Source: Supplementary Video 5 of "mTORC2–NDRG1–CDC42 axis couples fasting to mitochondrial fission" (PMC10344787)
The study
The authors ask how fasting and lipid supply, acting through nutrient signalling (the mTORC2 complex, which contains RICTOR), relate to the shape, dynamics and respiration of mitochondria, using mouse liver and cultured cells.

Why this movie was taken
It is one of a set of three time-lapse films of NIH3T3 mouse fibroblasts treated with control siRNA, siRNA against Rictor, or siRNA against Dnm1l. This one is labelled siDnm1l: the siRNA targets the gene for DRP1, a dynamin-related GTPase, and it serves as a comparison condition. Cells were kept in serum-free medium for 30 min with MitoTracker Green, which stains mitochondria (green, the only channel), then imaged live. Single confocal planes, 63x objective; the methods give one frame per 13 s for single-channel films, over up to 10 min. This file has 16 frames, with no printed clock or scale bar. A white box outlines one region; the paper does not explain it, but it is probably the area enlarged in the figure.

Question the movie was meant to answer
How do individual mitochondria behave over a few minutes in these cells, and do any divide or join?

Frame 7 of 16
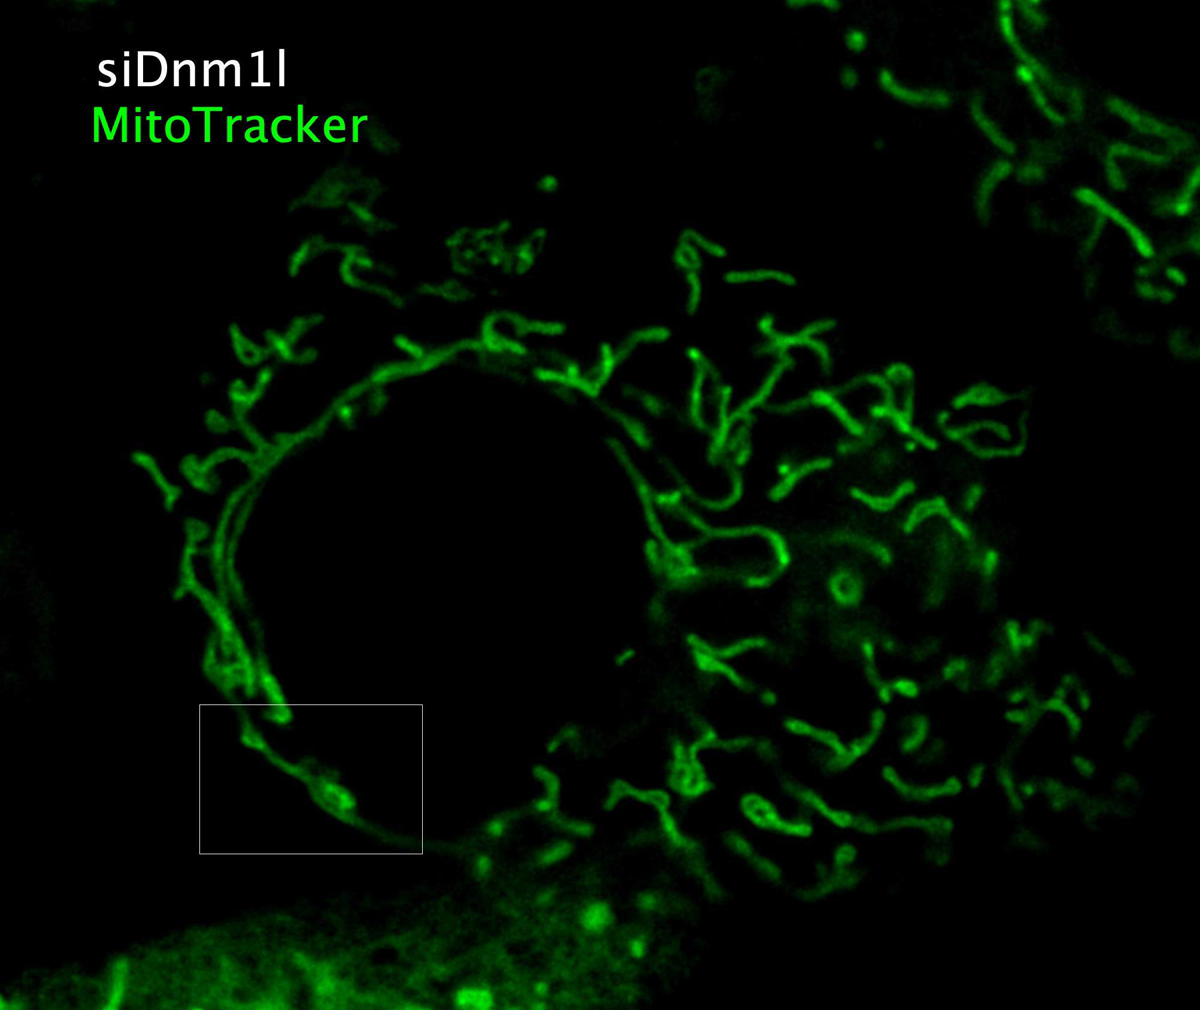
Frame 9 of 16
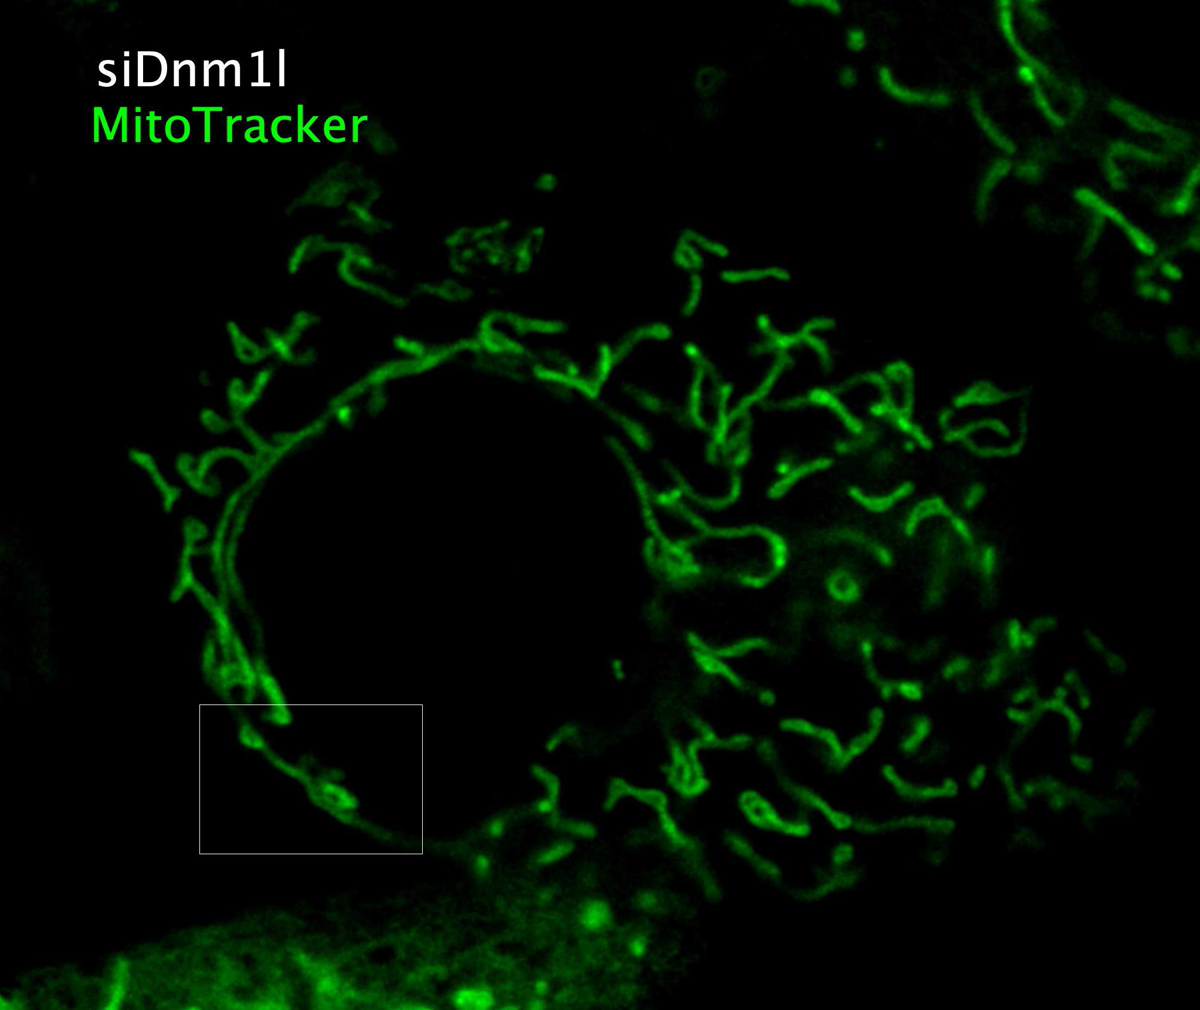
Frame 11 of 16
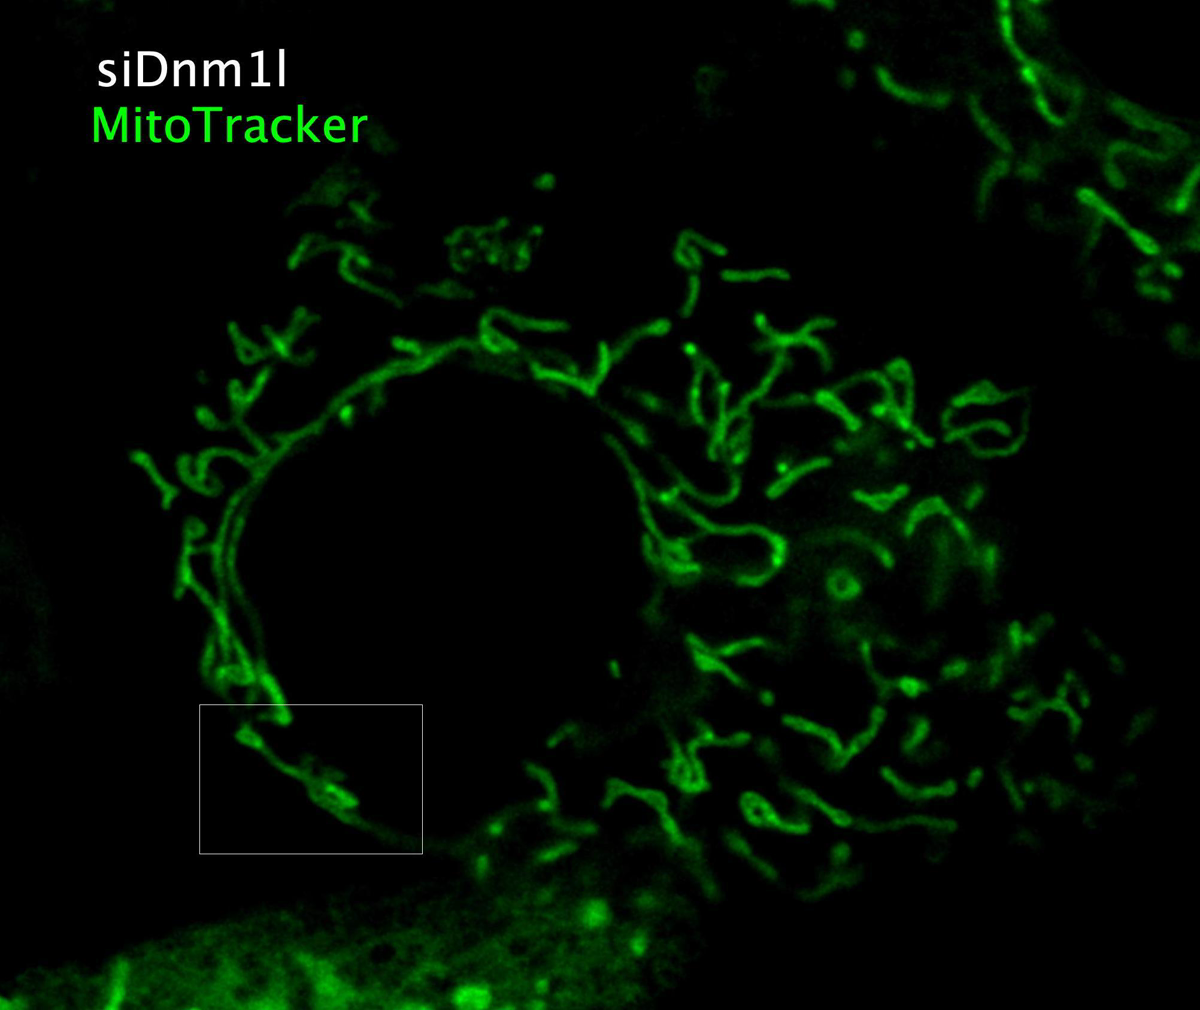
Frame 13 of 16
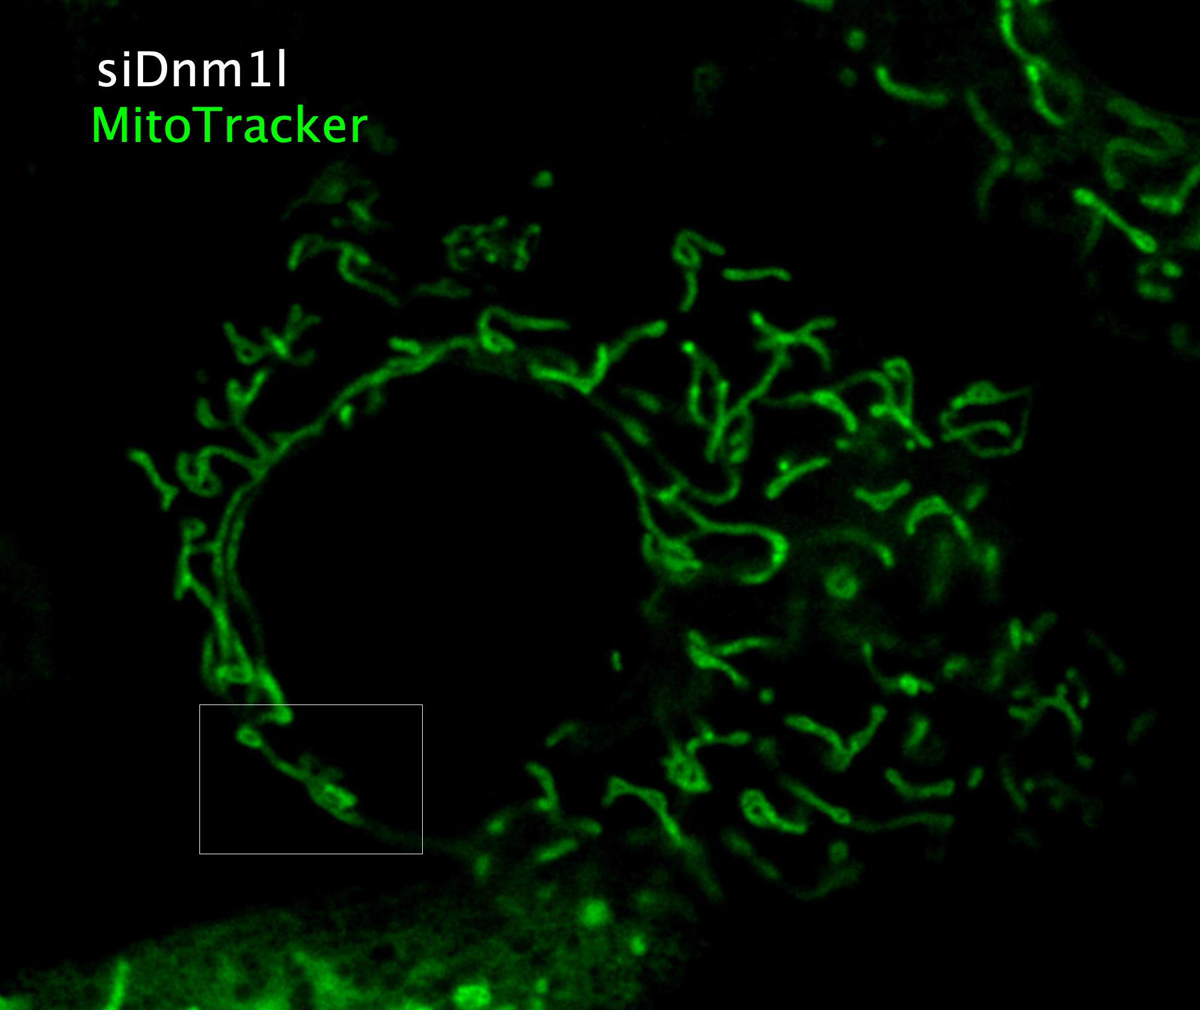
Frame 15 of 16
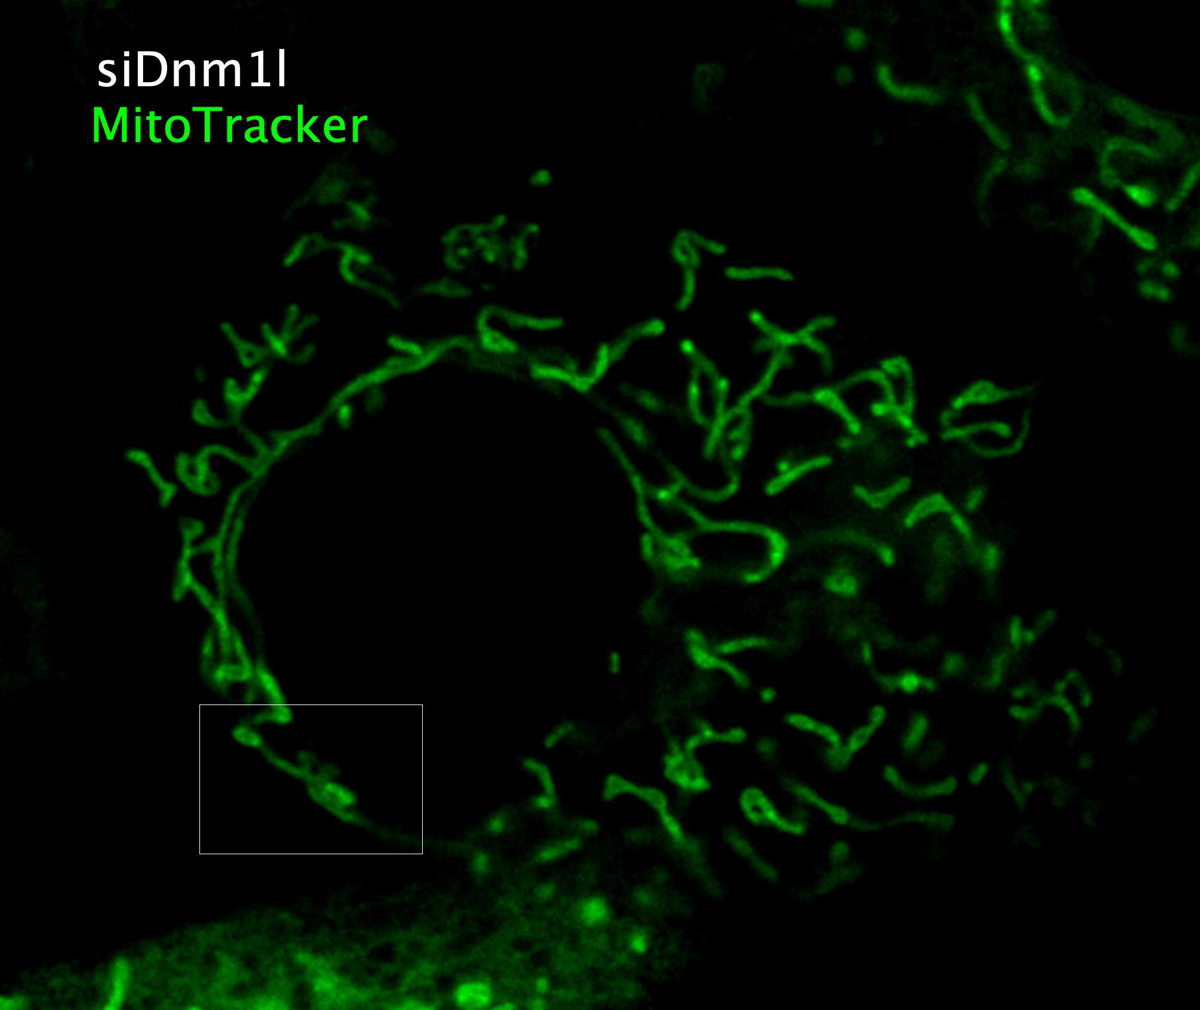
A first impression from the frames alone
The bulb of one tubule loses one connection and gains another within about a minute. Seen: the faint strand from the bulb to the perinuclear tangle weakens from about frame 7 and is gone by frame 10. A thin bridge to a neighbouring perinuclear tubule appears at about frame 12 and stays to the end, while the bulb keeps its brightness. Known: running fusion with weak fission would favour such a join. Inference: this could be a true division followed by fusion despite Dnm1l silencing, or an end that releases one tether and docks on another. The whole strand disappears rather than a single neck, so a thin tether retracting is as plausible as DRP1-type scission. A tilt through the focal plane could mimic either.

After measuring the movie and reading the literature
A mitochondrial bulb appears to swap its neighbour
In one mouse cell with reduced DRP1, the faint link from a mitochondrial bulb to its neighbours fades and about half a minute later a stub from another mitochondrion reaches the bulb; a similar swap is seen in the control cell, and one optical plane cannot show whether anything truly divided or fused.

A test of whether this bulb truly divided and fused needs a z-stack and matrix exchange. Neither exists for this one-colour, single-plane film, so what follows concerns visible links only, in 1 bulb of 1 cell.

The links do change. A faint strand joined the bulb to a tangle at the nuclear edge. Its strength was 32-40 to frame 7, then fell to 9 by frame 10, after a slow fade and with some haze left. The gap to a neighbouring rod stayed dark until frame 10 and then filled, with link strength 29-39 from frame 12. The neighbour already carried a side stub in frame 1; its tip advanced from frame 10 and met the bulb in frame 12. The bulb did not simply keep its brightness: its peak fell 22%, although its corrected sum rose 15%.

Why the strand fades is open. No whole-rim focus change explains it: between frames 5-6 and 10-11 the strand halves while the tangle loses 8% and the foot rod gains. Yet a lobe, a tail and the strand root nearby do change, and about a quarter of dim pixels on this rim fade as much. Retraction, local movement out of plane and scission all remain. The bridge is firmer, because a stub tip is seen to move and the published panels keep it to 195 s. Contact and fusion still look the same.

Controls lower the interest. In the siControl film a short rod loses its parent link (172 to 9-20) while a link to another rod rises from 4-22 to 45-60. I picked that event by eye, so it gives no rate. The siRictor example I had seen by eye failed the same measurement. A whole-field count varies with threshold and ranks splits opposite to the paper's fission rates, so it supports nothing about DRP1.

Fig. 3d enlarges this bulb but marks a later division in the tubule below it. In the movie that tubule remains joined. The paper plots reduced but continuing fission, and fusion, in siDnm1l cells. Fig. 5 and Extended Data Fig. 9 do not show the swap.

Fission followed by fusion within a minute is the commonest sequence in HeLa and MEF cells (PMC3359327); tubules that retract or fuse, also with DRP1 depleted, are known (PMC10998583; PMC7478960). The observation is real; its likely meaning is ordinary remodelling. What remains new is one example with the joining unproven.

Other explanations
1. True division of the strand followed by fusion, about 0.2 for the full sequence. For: order and timing. Against: no single neck; strand and root fade together (root to 0.46-0.53 of start in frames 11-15).
2. Focus or tilt, about 0.4 for the strand, 0.2 for the bridge. For: the strand was dim; after local alignment and bleaching correction the tangle falls to 0.84 and lower tail to 0.67, while the foot rod rises to 1.12 and a nearby lobe to 2.65; bulb sharpness falls 0.086 to 0.075; 24% of dim left-rim pixels (15-40) and 14% of 40-80 pixels lose at least 57% too, so such fading is common. Against: between frames 5-6 and 10-11 the strand halves (0.86 to 0.42) while tangle goes 1.00 to 0.92, body 1.00 to 0.98 and foot 1.02 to 1.07, and apart from the root (0.53) no region follows the strand's frame steps (correlations -0.54 to 0.19). So a whole-rim shift is unlikely; movement of the strand itself out of plane is not excluded.
3. Thin strand retracting, about 0.35. For: a bright wedge on the bulb top in frames 7-9 and the 15% rise in bulb sum. Against: falling bulb peak, and the measuring circle may include the bridge.
4. Docking without fusion: cannot be excluded.
5. Bleaching or file fault: rejected; strand and bridge change in opposite directions.

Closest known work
Nearest: PMC3359327 (opened). Living HeLa and MEF cells; fission then fusion within 15-60 s is the most frequent sequential pattern in both (0.41 in HeLa). Same: order and time scale. Differs: the passages I read have no DRP1 silencing.
PMC10998583 (opened): thin mitochondrial tubules retract, disconnect, or reach and fuse with another mitochondrion; DRP1 knockdown lowers force-triggered fission (46.2 to 8.7 x10^-3 per min per square micrometre) without abolishing it. Differs: optogenetic pulling, COS-7.
PMC7478960 (opened): KIF5B-driven tubules extend, retract and fuse, and tubulation is frequent in Drp1-RNAi MEFs. Differs: about nucleoid transport.
PMC10344787 (source, opened).
PMC3986258 and PMC3486901 (abstracts only): shape linked to events; tip-to-tip and tip-to-side reactions.
Left as new: only one documented partner swap of one bulb in an siDnm1l cell, with the joining unproven; no new kind of event.

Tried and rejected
Whole-field join/split count, rejected as a rate. Joins per component at thresholds 20, 25, 30: siDnm1l 0.12, 0.09, 0.07; siControl 0.13, 0.13, 0.10; siRictor 0.12, 0.12, 0.12. Splits: siDnm1l 0.10, 0.10, 0.08; siControl 0.06, 0.07, 0.05; siRictor 0.11, 0.11, 0.11. My first draft gave only joins at threshold 20 and called them alike; at 25 and 30 they are lower in siDnm1l. Splits come out lowest in siControl, opposite to the published fission rates, so the count mixes overlap and focus. It did find the boxed event at threshold 25. The first draft also said that sharpness of the bulb did not fall; it fell 13%. The drift value near zero in a check was pinned by the printed box; a check gives up to 3.8 px locally. A check failed on a window error and was rerun as a check. Further searches found nothing closer.

